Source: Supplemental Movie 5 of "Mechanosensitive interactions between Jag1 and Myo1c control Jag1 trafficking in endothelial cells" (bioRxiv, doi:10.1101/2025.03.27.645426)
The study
The authors culture human umbilical vein endothelial cells (HUVECs) with or without fluid shear stress and ask how the Notch ligand Jag1, a surface membrane protein, is distributed and trafficked, and which proteins are near it.

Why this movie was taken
It is one of two recordings under static conditions (Movies 4 and 5), to be compared with recordings under shear (Movies 1-3). The HUVECs were transduced with lentivirus carrying Jag1-eGFP; the single grey channel shows eGFP, so brighter areas have more tagged Jag1 signal. There is no nuclear or membrane marker. Imaging was on a fluorescence microscope with a 40x air objective, one image every 4 min, 2 s exposure; bright outlier pixels were removed by software. One panel; the printed clock (hours:minutes) runs from 00:00 to 06:00 over 91 frames. Scale bar 20 µm. The frames carry no condition label; static is taken from the movie number.

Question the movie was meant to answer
Without flow, where is Jag1-eGFP in the cells, and does its distribution, or the cells' shape or position, change over time?

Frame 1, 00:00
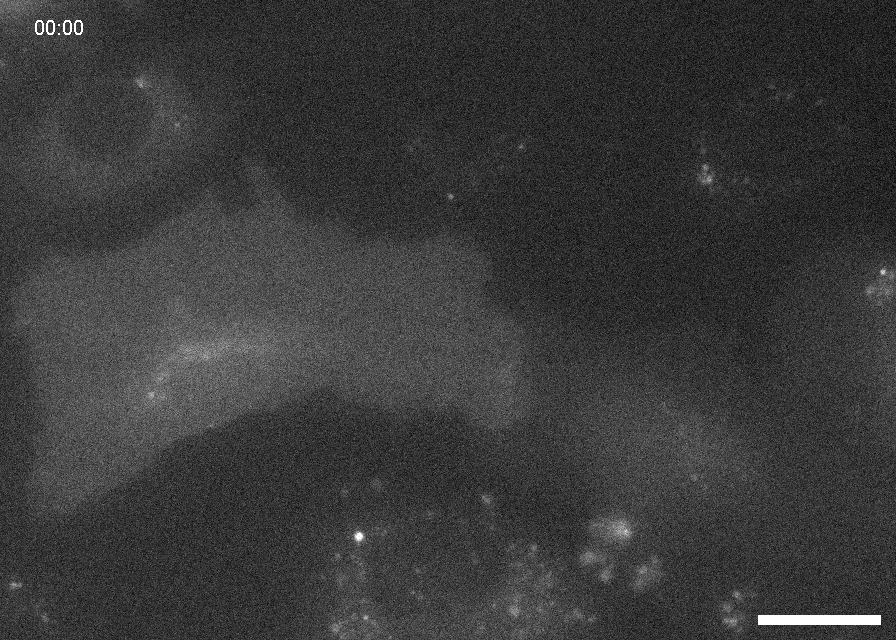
Human endothelial cells line blood vessels and use Jag1, a single-pass membrane protein, to activate Notch on the cells they touch. Jag1 is made in the ER, passes through the Golgi to the surface, and is taken up again into endosomes for recycling or lysosomal breakdown, so the surface pool depends on the balance of delivery and uptake. The experiment asks how Jag1-eGFP is placed when no flow gives the cells a direction.

At the start, the cells differ in how they hold the tagged protein. One widely spread cell, about 80 µm long, carries a diffuse signal over its whole area, with no clear build-up at one end or along its border. This fits Jag1 across the plasma membrane, though ER or freed eGFP could add to it in widefield. A brighter curved band with a few puncta inside it may be Golgi or endosomes next to the nucleus. A neighbour shows a dim ring around a dark, probably nuclear area, while other cells show mainly clustered puncta, probably endosomes or lysosomes, with some autofluorescence possible. Short protrusions on the spread cell's edge suggest it can move. Dark regions may hold untransduced cells, so cell contacts cannot be mapped.

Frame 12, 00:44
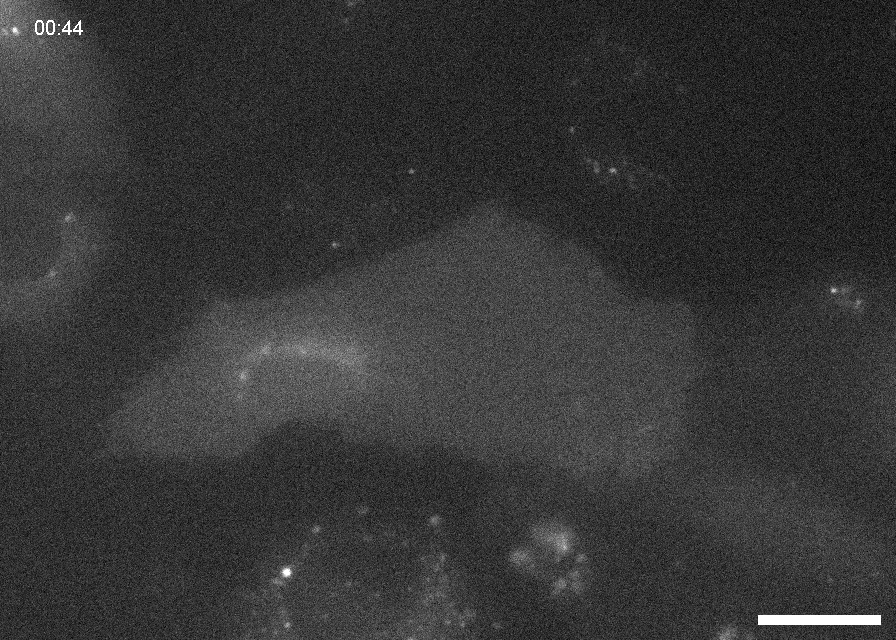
Without flow, the spread cell has polarised in shape and is migrating. Its front moved forward about 25 µm and its body about 17 µm in 44 min. Several neighbours moved the opposite way, while a dim cell just ahead moved with it, so stage drift alone cannot explain the motion. The broad rear lost its upper corner early, then narrowed to a tapering tail, while the front widened into a lamella with changing folds that look like ruffles. Actin-driven protrusion at the front and actomyosin contraction at the rear probably power this, though neither is labelled.

Jag1-eGFP does not follow this polarity: its diffuse signal fills the new lamella without lasting enrichment at front or rear, as expected if the protein spreads freely with the membrane. The brighter arc travels with the cell body and now curves more clearly around a probable nucleus, supporting Golgi or perinuclear endosomes. It lies along the flank of the nucleus rather than ahead of it, so the cell is migrating fast before this compartment faces its front. Neighbours keep their punctate or perinuclear patterns as they move.

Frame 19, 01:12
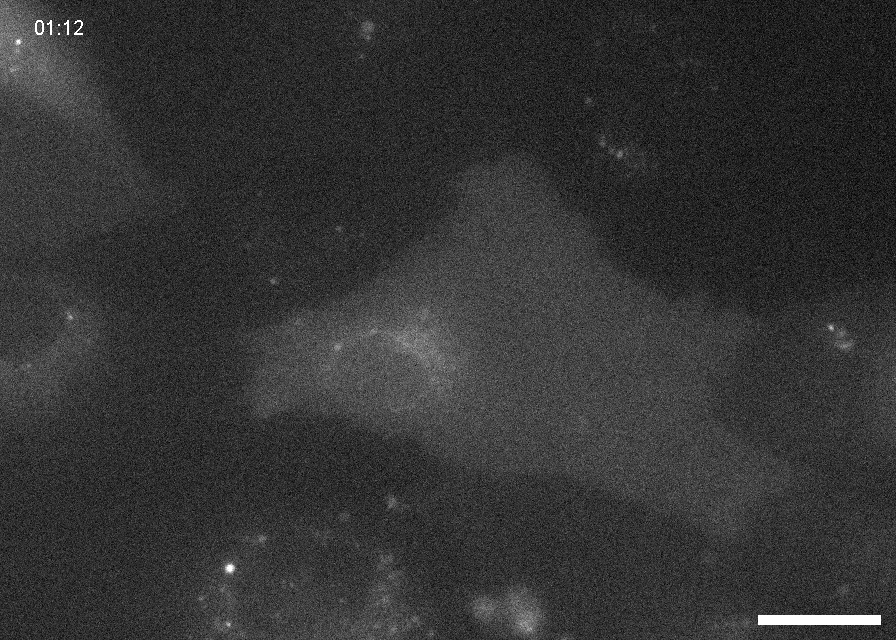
The migrating cell is pulling in its rear while splitting its front, so without flow its direction is not fixed. The tail tip advanced steadily, about 23 µm in 28 min, and went from tapered to blunt, while the nuclear region moved about 14 µm; adhesion release and actomyosin contraction probably drive this. At the front, one lobe grew sideways and another extended about 20 µm ahead, where a neighbour's dim process faded or withdrew. The edge between the lobes advanced only a few micrometres and became concave. Perhaps local contact or uneven adhesion holds it back, but the unlabelled borders cannot show this.

Jag1-eGFP still spreads evenly into both lobes, with no lasting build-up at the retracting rear. The perinuclear arc changed more: it now wraps the leading side of the nucleus and is brightest there. Golgi or recycling endosomes often sit ahead of the nucleus in migrating endothelial cells, so this fits internal polarity, though it does not show directed Jag1 delivery. Nearby cells keep moving in different directions.

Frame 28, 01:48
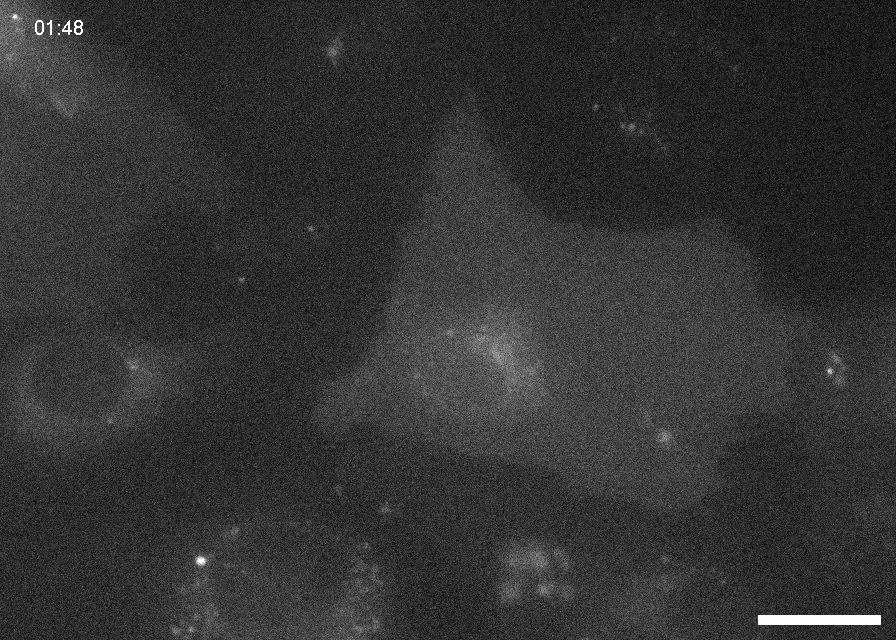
Without flow, the migrating cell has settled its split front by replacing one protrusion with another. The far-reaching lobe held until about 01:28, then withdrew roughly 12 µm, while the concave edge beside it filled in by about 14 µm to form a broad front. The sideways lobe sharpened into a tapering arm with concave sides, suggesting that its tip stayed adherent while contraction pulled the adjacent edges inward. The tail advanced more slowly than before, about 10 µm overall, and finally respread a few micrometres as a blunt foot, while the nucleus moved about 13 µm.

Jag1-eGFP again fills the new front and the narrow arm evenly. Its perinuclear pool has gathered from an arc into a denser patch ahead of the nucleus, still fitting Golgi or recycling endosomes. In the front lamella a faint punctum, visible by about 01:40, moves forward with the cell and may be a vesicle or a small membrane fold. A much brighter spot beside it is seen only at 01:48. Two neighbours behind the cell now advance toward it; the one below drifts oppositely, so there is no shared direction.

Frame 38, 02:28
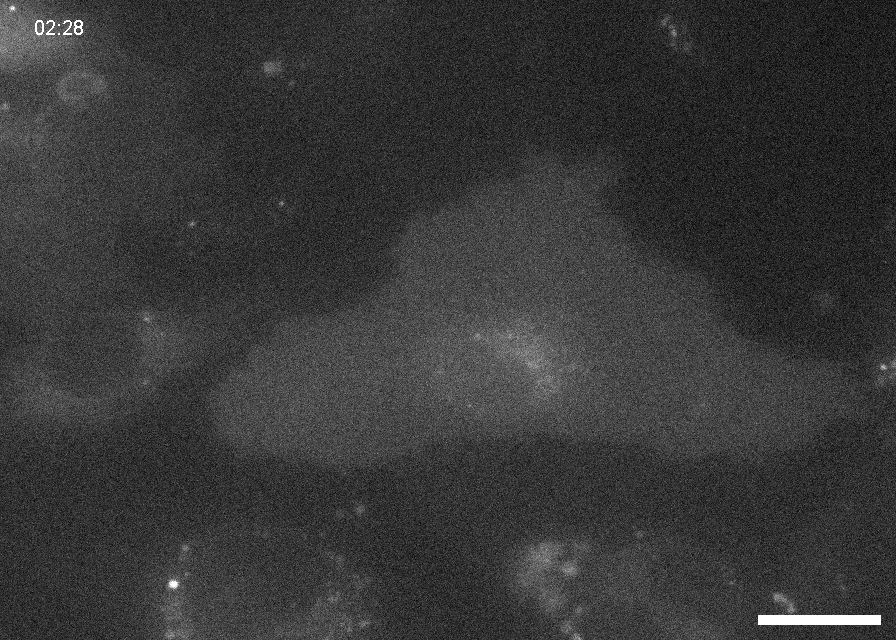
Without flow, the migrating cell has lost its front–rear order: its former tail has become a second leading edge. The foot that had just respread kept advancing backward, about 17 µm in 40 min, and widened into a smooth, rounded lamella. The old front still gained about 9 µm but narrowed as its lower margin drew in. From about 02:00 its tip met a neighbour's punctate cluster, which moved off ahead of it by a similar distance; the unlabelled borders cannot show whether contact slowed the front. Pulled both ways, the cell lengthened from about 80 to 106 µm while its perinuclear region moved only about 4 µm. Local actin protrusion at both ends probably now outweighs rear contraction.

The sideways arm shortened about 10 µm, blunted by about 02:08 and broadened into a ruffling lobe, so its anchored tip probably let go.

Jag1-eGFP fills both opposing lamellae evenly. The perinuclear pool stays on the original front side of the nucleus, so it has not reoriented toward the new protrusion. The bright spot near the front was gone by 01:52, but the fainter punctum beside it persists in the front lamella at a similar distance from the nucleus, so it is a lasting small structure rather than a front-wide build-up.

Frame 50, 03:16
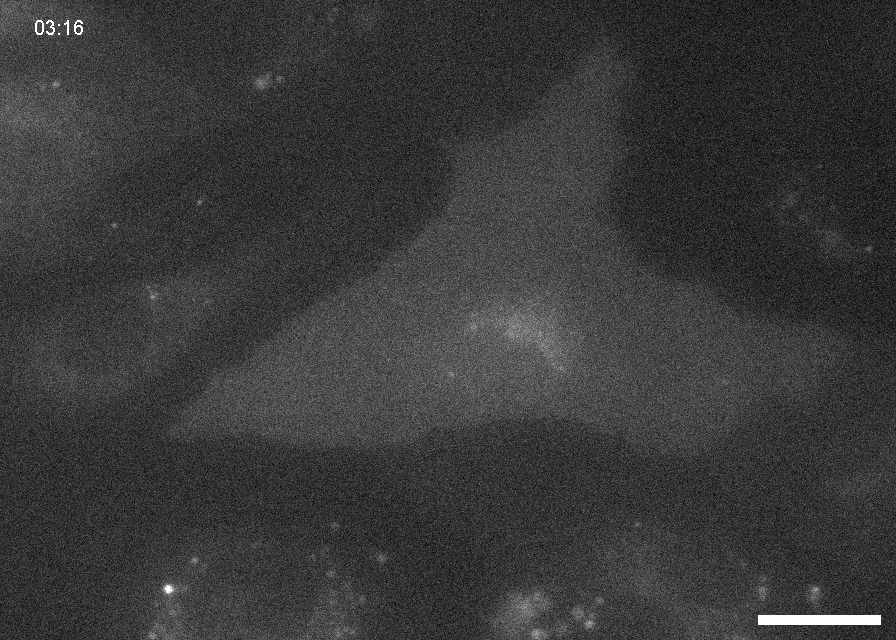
Without flow, the cell is now tripolar rather than front-to-rear: three protrusions pull on a body that barely travels, its perinuclear region shifting only about 4 µm in 48 min. The sideways lobe became the most productive, advancing about 19 µm. It forked by 02:52, then after 03:00 one horn surged about 9 µm while the other shrank to a shoulder, leaving one tapered arm. Its concave flanks fit an adherent tip with contracting sides.

The old front collapsed fast, losing roughly 13 µm by 02:36 and leaving a ragged edge, then regrew as a narrower process by 03:08 and bulged a new lobe from its lower margin by 03:16. The former tail gained about 7 µm but narrowed to a point. Probably the arms compete for actin and adhesion, with no flow cue to pick a winner.

Jag1-eGFP fills each new arm evenly and does not mark the winner. The perinuclear arc now caps the nucleus more on the side facing the growing arm; organelle reorientation or nuclear rotation could explain this.

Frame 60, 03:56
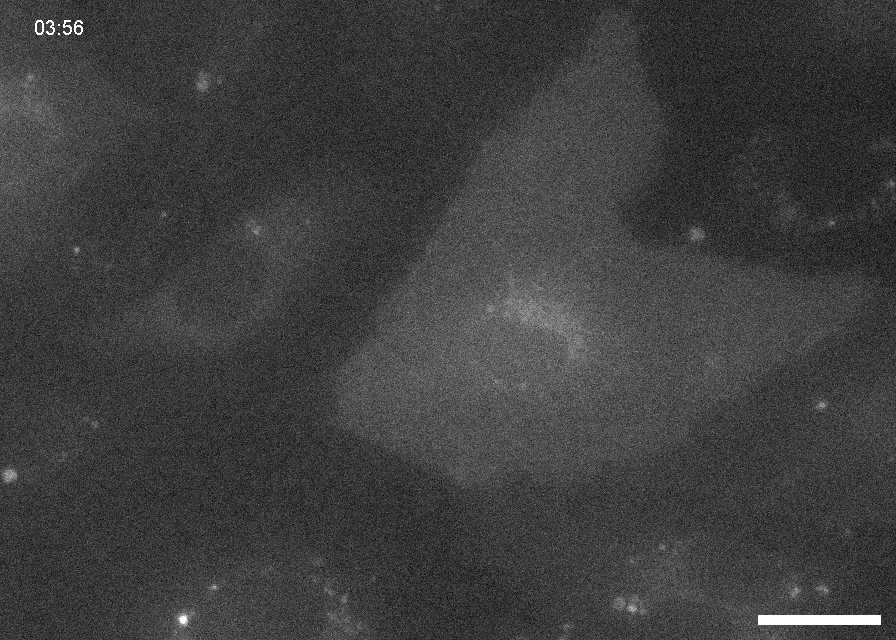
Without flow, the competition among the three arms has now been lost by the former tail, which is a rear again. Its pointed tip retracted about 28 µm in 40 min, with the largest step (about 8 µm) before 03:24, and turned blunt by about 03:36. Release of tip adhesions followed by actomyosin contraction probably explains this. The perinuclear region moved only about 3 µm, so the cell shortened more than it travelled.

The other two arms reached the limits of the view by about 03:36, so their full extension cannot be measured. The sideways arm then widened into a lobe by 03:56. Meanwhile the concave lower margin bulged outward about 10 µm, so protrusion continued even as the tail withdrew.

Jag1-eGFP remains diffuse, with no build-up in the retracting tail. Its perinuclear arc still caps the nucleus between the two surviving arms, with small puncta on the opposite side. The adjacent neighbour advanced about 20 µm toward the withdrawing cell, but a dark gap remains, so contact-triggered retraction is unproven.

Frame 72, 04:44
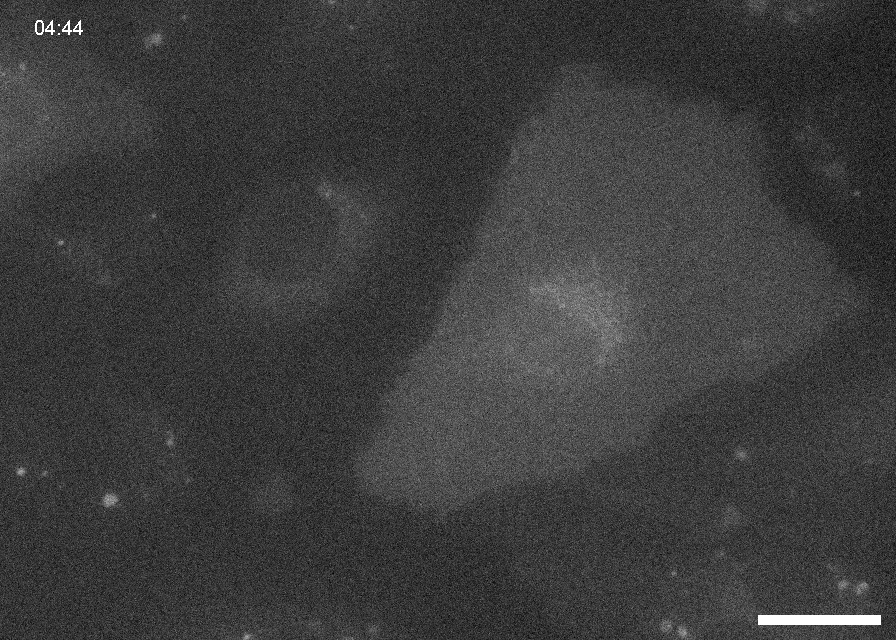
Without flow, the cell has merged its two surviving arms into one broad front and is front-to-rear polarised again. Between 04:04 and 04:20 the notch between the arms filled with a new lobe advancing roughly 20 µm. Meanwhile the longer arm let go: its tip pulled back about 19 µm, mostly after 04:12, leaving a flat edge that regrew about 10 µm, fastest before 04:28. The other arm lost about 7 µm, then largely recovered. Probably Rac/Arp2/3-driven branched actin spread into the gap as the arm's tip adhesions failed, though neither is labelled.

Opposite this front, the rear flank drew in and the rear corner became a blunt foot that slid about 11 µm sideways. The nucleus moved only about 6 µm toward the front, so remodelling still exceeds travel.

Jag1-eGFP fills the new lamella evenly. Its perinuclear arc already faced the notch before it filled, consistent with organelle polarity preceding the front, but not proof that it guides it. The adjacent neighbour kept following, about 14 µm, and rounded up.

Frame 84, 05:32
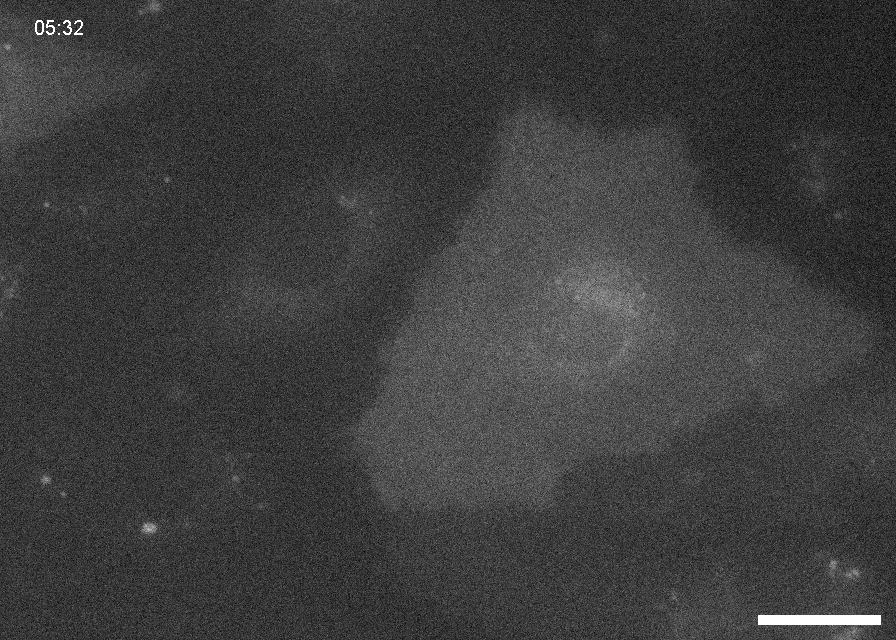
Without flow, the cell has lost its single broad front: it protrudes again from the old rear while the front splits. Until about 05:00 the front held and its margin filled out, but the rear foot then spread, fastest between 04:52 and 05:08, into a broad lamella. This lamella pulled in at one side by 05:24 and regrew by 05:32, leaving a rear edge about 25 µm wide. From 05:08 the front corner withdrew about 11 µm and notches formed on both sides of it, while the other arm kept its reach and broadened. Limited actin and membrane tension may couple growth at one end to loss at the other, though neither is measured.

The nucleus shifted only about 4 µm. Jag1-eGFP fills the new rear lamella evenly, while its perinuclear pool stays on the old front side. That pool therefore did not predict this protrusion, weakening the idea that it guides the front.

The adjacent neighbour stalled and its ring dimmed, perhaps from flattening or focus. The cell's flank expanded toward it, which argues against simple repulsion.

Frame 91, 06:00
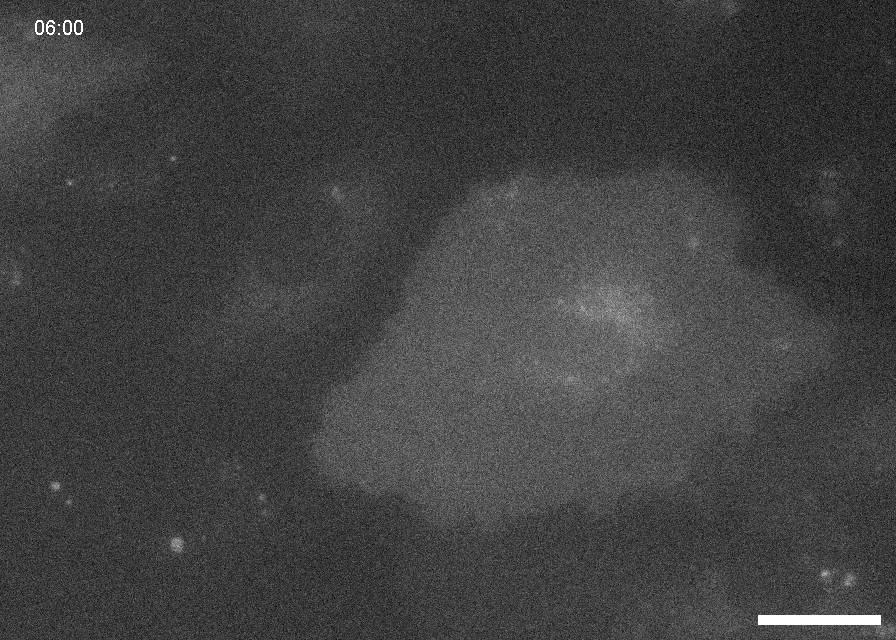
Without flow, the cell ends the recording by retracting its old front and rounding out instead of choosing a new direction. The front corner withdrew about 13 µm, fastest before 05:36, while the other arm's tip pulled back about 7 µm, mostly between 05:44 and 05:52. The rear lamella advanced steadily by about 7 µm, the notch beside it filled within minutes, and the upper flanks bulged into the concavities. Spread area stayed near 3,100 µm², so the cell is redistributing its area rather than collapsing. Actomyosin contraction at the tips with actin protrusion between them probably explains this; the nucleus shifted only a few micrometres.

Jag1-eGFP stays diffuse through growing and retracting regions, and its perinuclear pool still faces the retreating side, again opposite the advancing rear. One small bright punctum is an exception: from 05:36 to 06:00 it stays about 2 µm inside the withdrawing corner and moves inward with it by about 6 µm. It could be membrane folding as the edge slackens, or uptake there; in other cells lower membrane tension triggers endocytosis of surface protein at protrusions [PMC5358338]. Other spots near the front flicker.

The neighbour's ring stays faintly visible with little change in contrast, so neither gain nor loss of Jag1 is shown there. Over six hours, this cell's shape and polarity changed repeatedly, without a broad or lasting Jag1 build-up along its edge; this is mainly one cell's evidence.

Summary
Endothelial cells make Jag1 in the ER, pass it through the Golgi to the surface and take it back into endosomes, so its distribution reflects secretion, uptake and membrane spreading. The main Jag1-eGFP cell, the only one visible as a widely spread, diffusely labelled whole, migrated persistently at first: from 00:00 to about 01:48 it extended a lamella, pulled in its tail and carried its perinuclear region forward at about 27 µm/h. It then lost this order. Its tail became a second front by 02:28, three arms competed by 03:16, the tail retracted by 03:56, and the remaining arms merged into one broad front by 04:44. By 05:32 the old rear was protruding again, and by 06:00 the cell had rounded out as its old front withdrew. Its spread area rose by about a fifth over the movie, to about 3,150 µm². Actin protrusion and actomyosin contraction probably drove these swaps, though neither is labelled. Jag1-eGFP stayed mainly diffuse, with a brighter perinuclear pool that is probably Golgi or recycling endosomes and a few small puncta. Neighbours kept mainly punctate or ring-like signal and moved in different directions.

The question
The movie answers this partly. In the main cell, Jag1-eGFP is spread over the whole cell and concentrated beside the nucleus; it shows no broad, lasting enrichment at any edge, whether protruding or retracting (00:00, 01:12, 03:16, 04:44, 06:00). The brightest patches of its outer margin never exceed about 1.35 times the margin's typical signal. In the sheared cell of Movie 1, where a bright patch forms at one margin after about 01:00, the same ratio reaches about 2.5. The exceptions here are small: a punctum in the front lamella from about 01:40, and one just inside the withdrawing corner from 05:36. The overall pattern therefore stays the same while the cell's outline changes greatly, and the perinuclear pool gathers and reshapes. The cell moves, mostly before about 02:00, without sharing a direction with its neighbours. Widefield imaging cannot separate surface Jag1 from internal protein or freed eGFP, and unlabelled borders hide junctional Jag1. The comparison is one cell against one cell, so it does not establish a flow effect. Separate work found endogenous Jag1 polarised in the flow direction in HUVECs after 24 h of shear [PMC13440619].

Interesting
1. The perinuclear pool stayed on the old front side of the nucleus while the opposite end protruded (02:28, 05:32, 06:00), and it lay beside the nucleus, not ahead of it, when migration began. Perhaps organelle position is slow to follow, or does not set, protrusion direction; removing the centrosome does not stop endothelial cells polarising and moving [PMC5898915]. The offset is clear, its meaning uncertain. Golgi, centrosome and nuclear markers, with local Rac photoactivation, would test it.

2. The cell nearly stopped travelling after about 01:48 (about 5 µm/h) yet kept protruding and spread wider. Competing fronts sharing limited actin or membrane tension could explain this; in neutrophils, tension limits secondary fronts [PMC4900667]. Neighbours or phototoxicity could too. The change is clear, the cause is not. Membrane-tension and actin reporters, less light, and tracking many cells would help.

3. Cells differed persistently in Jag1-eGFP pattern: diffuse in one, punctate or ring-like in others. Expression level, faster uptake, lysosomal delivery or autofluorescence could explain this. I am confident of the difference only. Surface Jag1 staining, EEA1 and LAMP1 labelling, endocytosis block and untransduced controls would separate them.

4. A Jag1-eGFP punctum stayed with the withdrawing corner for the last 24 min, moving inward with it. Membrane folding or local uptake could explain it. Its persistence is clear, its nature is not. A plain membrane marker and a surface-only Jag1 label would tell them apart.

